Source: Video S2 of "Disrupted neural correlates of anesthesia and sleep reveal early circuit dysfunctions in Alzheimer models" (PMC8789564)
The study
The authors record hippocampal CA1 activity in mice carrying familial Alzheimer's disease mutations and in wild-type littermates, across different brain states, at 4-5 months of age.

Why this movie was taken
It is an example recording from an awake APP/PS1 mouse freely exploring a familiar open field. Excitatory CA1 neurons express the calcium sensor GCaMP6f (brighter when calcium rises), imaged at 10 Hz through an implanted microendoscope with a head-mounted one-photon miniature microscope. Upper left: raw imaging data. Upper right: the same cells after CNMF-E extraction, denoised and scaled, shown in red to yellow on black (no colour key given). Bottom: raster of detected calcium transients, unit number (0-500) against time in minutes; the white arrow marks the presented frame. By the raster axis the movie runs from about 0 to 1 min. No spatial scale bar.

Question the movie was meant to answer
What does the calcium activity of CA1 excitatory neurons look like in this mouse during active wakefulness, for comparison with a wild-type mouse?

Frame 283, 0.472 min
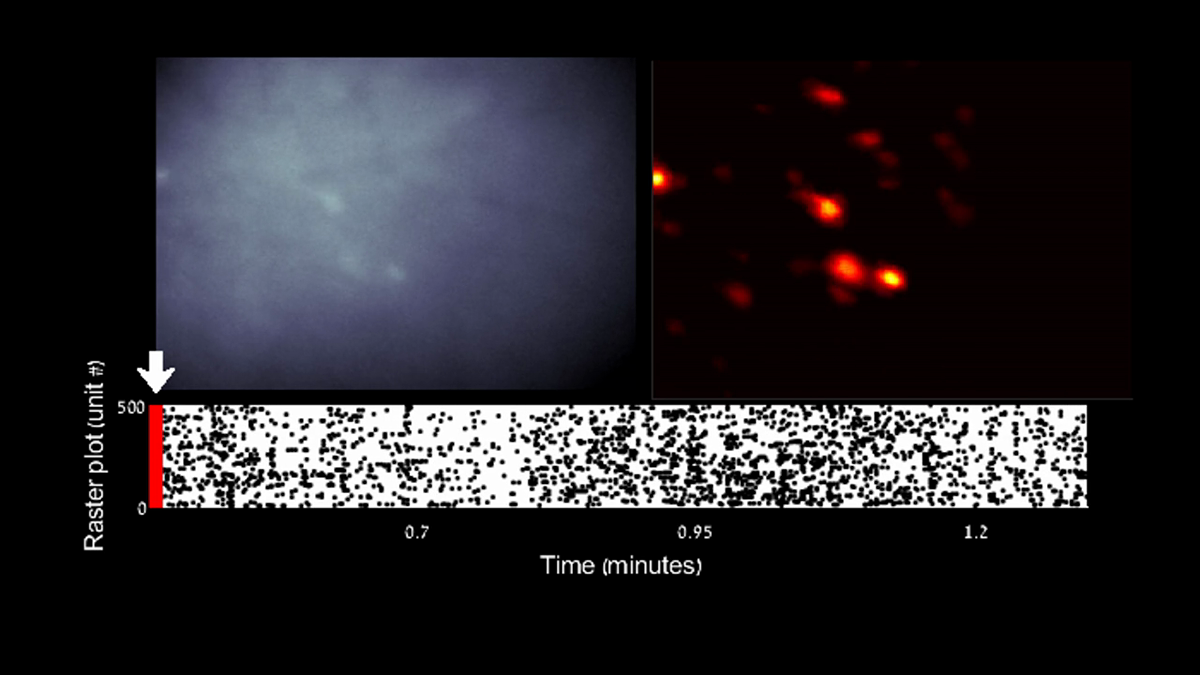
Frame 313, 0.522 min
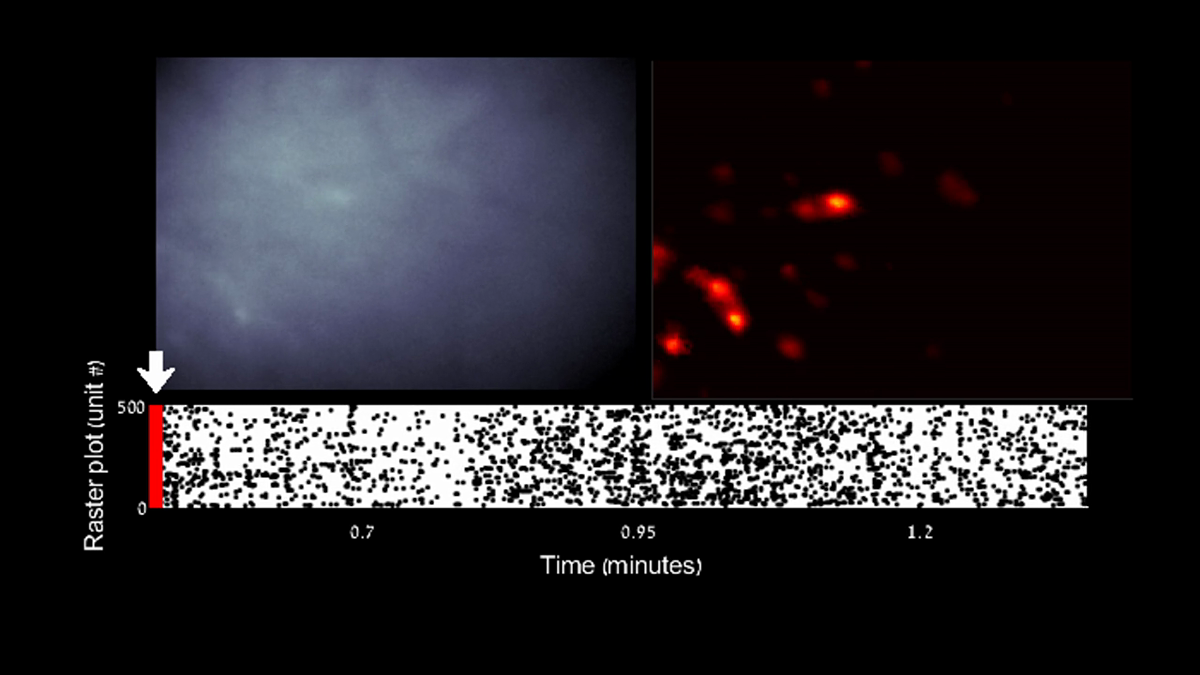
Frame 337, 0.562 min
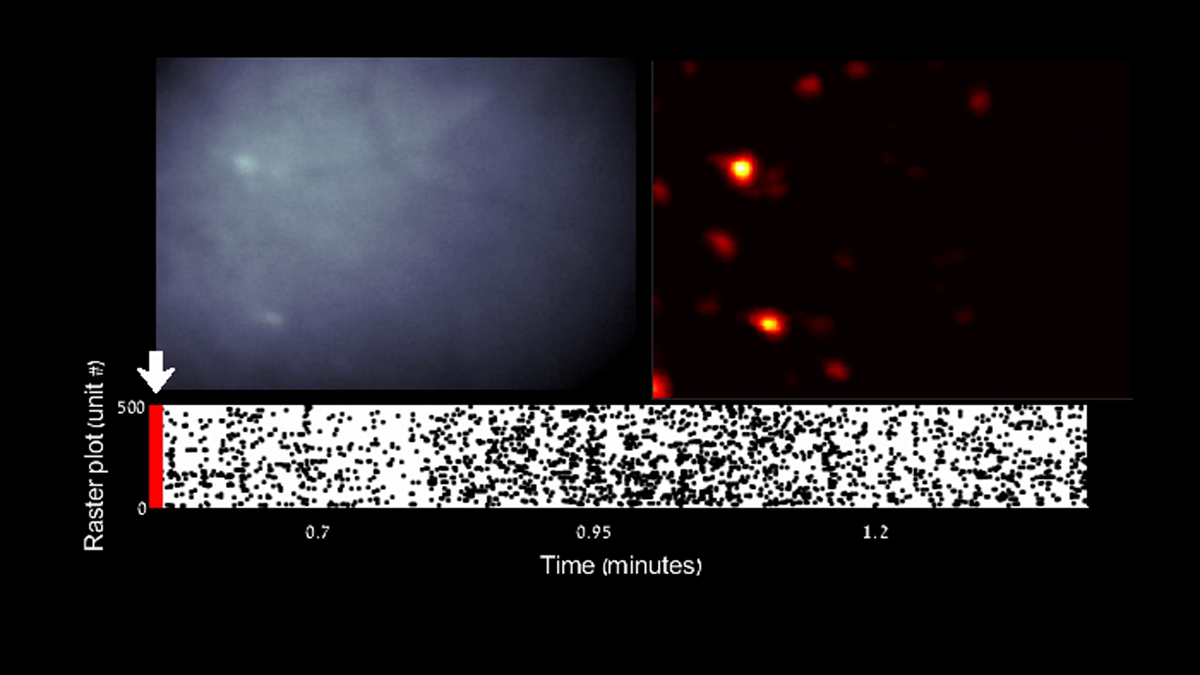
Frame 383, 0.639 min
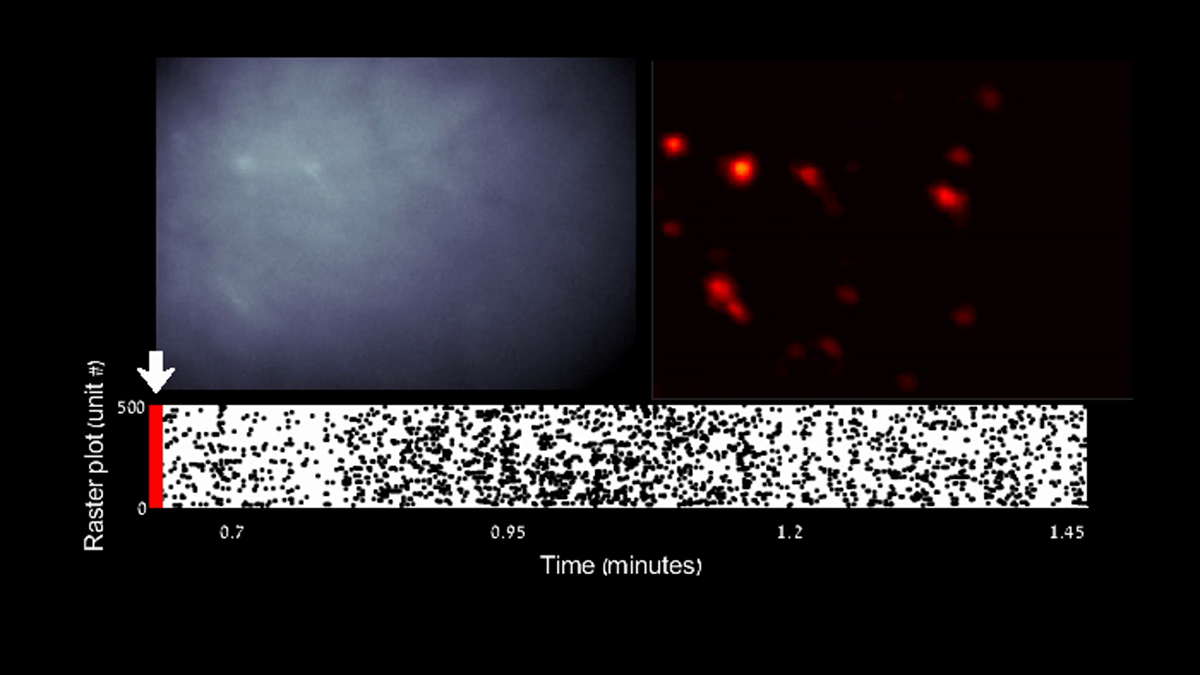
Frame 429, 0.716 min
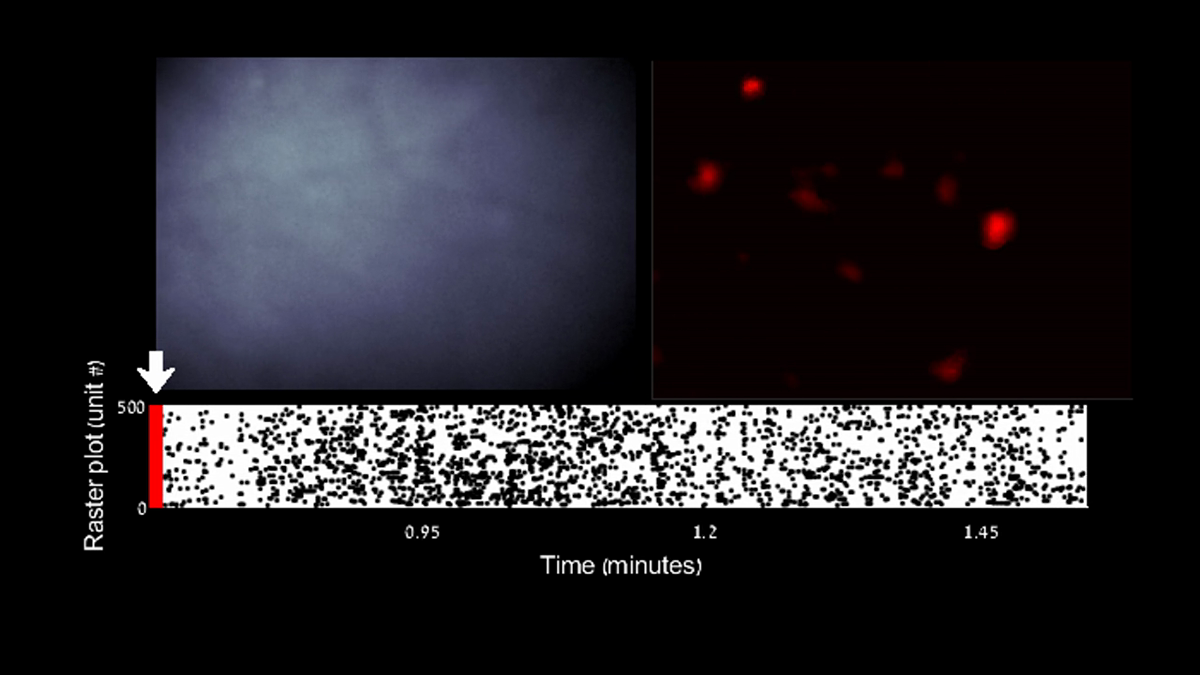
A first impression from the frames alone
A small scattered ensemble stays in place for about five seconds around the persistently active neuron. The notes treat 0.540-0.632 min as one unusually long-firing neuron. Across the sampled frames, other sites are held too. The lower-edge site is lit at the same position at 0.542, 0.562, 0.570, 0.599 and 0.627 min. The nearer site is lit at 0.562, 0.570, 0.599 and 0.627 min. By 0.639 min the persistent cell is fading, the nearer site is almost dark, and the lower-edge site is gone or replaced. Elsewhere in the movie, membership mostly turns over within a second or so. A held ensemble would suggest sustained shared input, for example a mouse stopping where several place fields overlap, rather than one cell-autonomously overexcitable neuron. The sampled frames do not show whether the dimmer cells fired continuously or in repeated short bouts.

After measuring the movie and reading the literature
A few scattered hippocampal neurons stay active together
In one mouse exploring a familiar box, one very bright memory-area neuron stayed active for about five seconds while neurons at two distant spots flashed repeatedly, and this could reflect the animal lingering in one place or behaviour, but its position is not shown and chance overlap is not ruled out.

CA1 pyramidal cells in a mouse moving through a familiar box often fire in brief bouts. The first reader proposed that around 0.54-0.63 min one persistent bright neuron was joined by two dimmer cells held for the same five seconds, suggesting shared input.

Two limits come first. The movie has no position or speed, so the proposed cause cannot be tested. And the simplest count goes against it: 3 of 144 distant sites were active at least 60% of the episode, a number matched or beaten in 22% of same-length windows.

The sites themselves are real. The bright cell is on from frame 323 to about 377. The lower-edge site runs from 319 to 378 as repeated bouts with decay between them. The nearer site is at least two overlapping units, one mainly at 322-324 and 337-339, the other from 339 to 380, about four seconds. All three locations brighten in the raw panel while 4 of 4 control spots stay flat. That settles the reader's open question: short bouts, not continuous firing.

Is the grouping more than chance? With the bright cell and its surroundings removed, pattern stability at lags of 2 s or more peaks in the window starting at frame 327 (p=0.010) and breaks near frame 376. But this rests on the same few units: without them the window is ordinary, ranking at 21%. The shuffle also ignores shared rate changes. Starts are staggered, and only the bright cell and the lower-edge cell end together (377 and 376). Onsets are not synchronised in any of 10 pairs, which speaks against a network burst and fits either slow shared tuning or independence. Another trio starts together at 245-246 and runs for 4-9 s, so held groups are not unique to this moment.

The held pattern does not return within the minute. Another, near 450-475, resembles frames 0-20 and 50-62, consistent with revisited places or states. I put shared slow tuning at about 50% and chance overlap at about 35%. A bright cell with its own overexcitability remains possible.

No run of 4 s or more appeared in 3 of 3 other movies opened, one awake wild-type and two anaesthetised. Single movies with unknown scaling cannot show a genotype effect.

In Figure 1, Figures S2 and S3 and the passages read, the paper does not report the episode. The nearest paper opened, PMC6802184, already shows discrete CA1 population states tied to location and behaviour. What is left is one unaligned example, of low interest.

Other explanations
1) Chance overlap of independent long bouts, noticed because P is conspicuous: about 35%. For: 22% of windows match the held count; effect vanishes without N and L; staggered starts at 319, 323 and 339; no return; N1 and L also fire together near 137-143 without P. Against: p=0.010 for P-free stability over all windows.
2) P is a cell-autonomously overexcitable neuron and the others are bystanders: about 12%. For: P is uniquely bright (mean amplitude 0.76, second longest run). Against: P is nearly quiet for the rest of the minute. Not excluded, and could act together with shared drive.
3) Scattered light, motion or extraction artefact: about 3%. Against: N is about 90 px and L about 225 px from P, with different rise times, and 4 of 4 control spots stay flat. Motion is not independently excluded: my motion estimate failed its control.
4) Network burst or epileptiform event: under 2%. Onsets do not coincide beyond chance in 10 of 10 pairs (lowest p 0.092 and 0.096, P with N1 and N2, where light bleed is possible).

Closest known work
Nearest opened: PMC6802184 (passages), Rubin et al. 2019: miniscope GCaMP6 imaging of CA1 in freely moving wild-type mice on a linear track; population activity sits in discrete states matching location and behaviour, found without behaviour data. Same: a population pattern held for one stretch. Differs: track, wild type, behaviour verified there. Left as new: only one unaligned episode in one mouse labelled APP/PS1, so essentially nothing.
PMC13400744 (opened): CA1 place cells fire more in-field than out-of-field while head-fixed male mice are kept stationary. Same: place-tuned firing at a fixed location. Differs: head-fixed, electrodes, imposed stops.
PMC8775446 (opened by keyword): miniscope CA1 in free exploration; nothing relevant in the passage returned.
PMC12517686 (abstract only): synchronous CA1 ensembles in about 25 ms windows; different time scale.
PMC10062487 (abstract only): intrinsic persistent firing of CA1 cells in slices; makes rival 2 possible.
PMC5037107 (Kay et al. 2016) could not be opened.

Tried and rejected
Motion proxy from raw-panel registration failed its 0.5-px synthetic control and was dropped. Bout-onset synchrony among P, N1, N2, L and (851,167): 0 of 10 pairs significant. Held-unit count: not beyond shuffle. Run-end clustering: 3 of 28 runs of 3 s or more have a last onset at 374-379, a count reached in 1.5% of windows, but one of the three is a site beside P, so only P and L are independent; not used as support. Lag-20 analysis over 30-frame stretches without P also peaks here (0.36 v shuffle 95% 0.30; 0 of 300 shuffles as high with a slightly different peak of the same curve); with N and L removed as well its peak moves to frame 378 (0.30, p=0.037), so another held stretch follows. N1-L correlation outside the episode is 0.53, resting on few events. First full-array average ran out of memory.

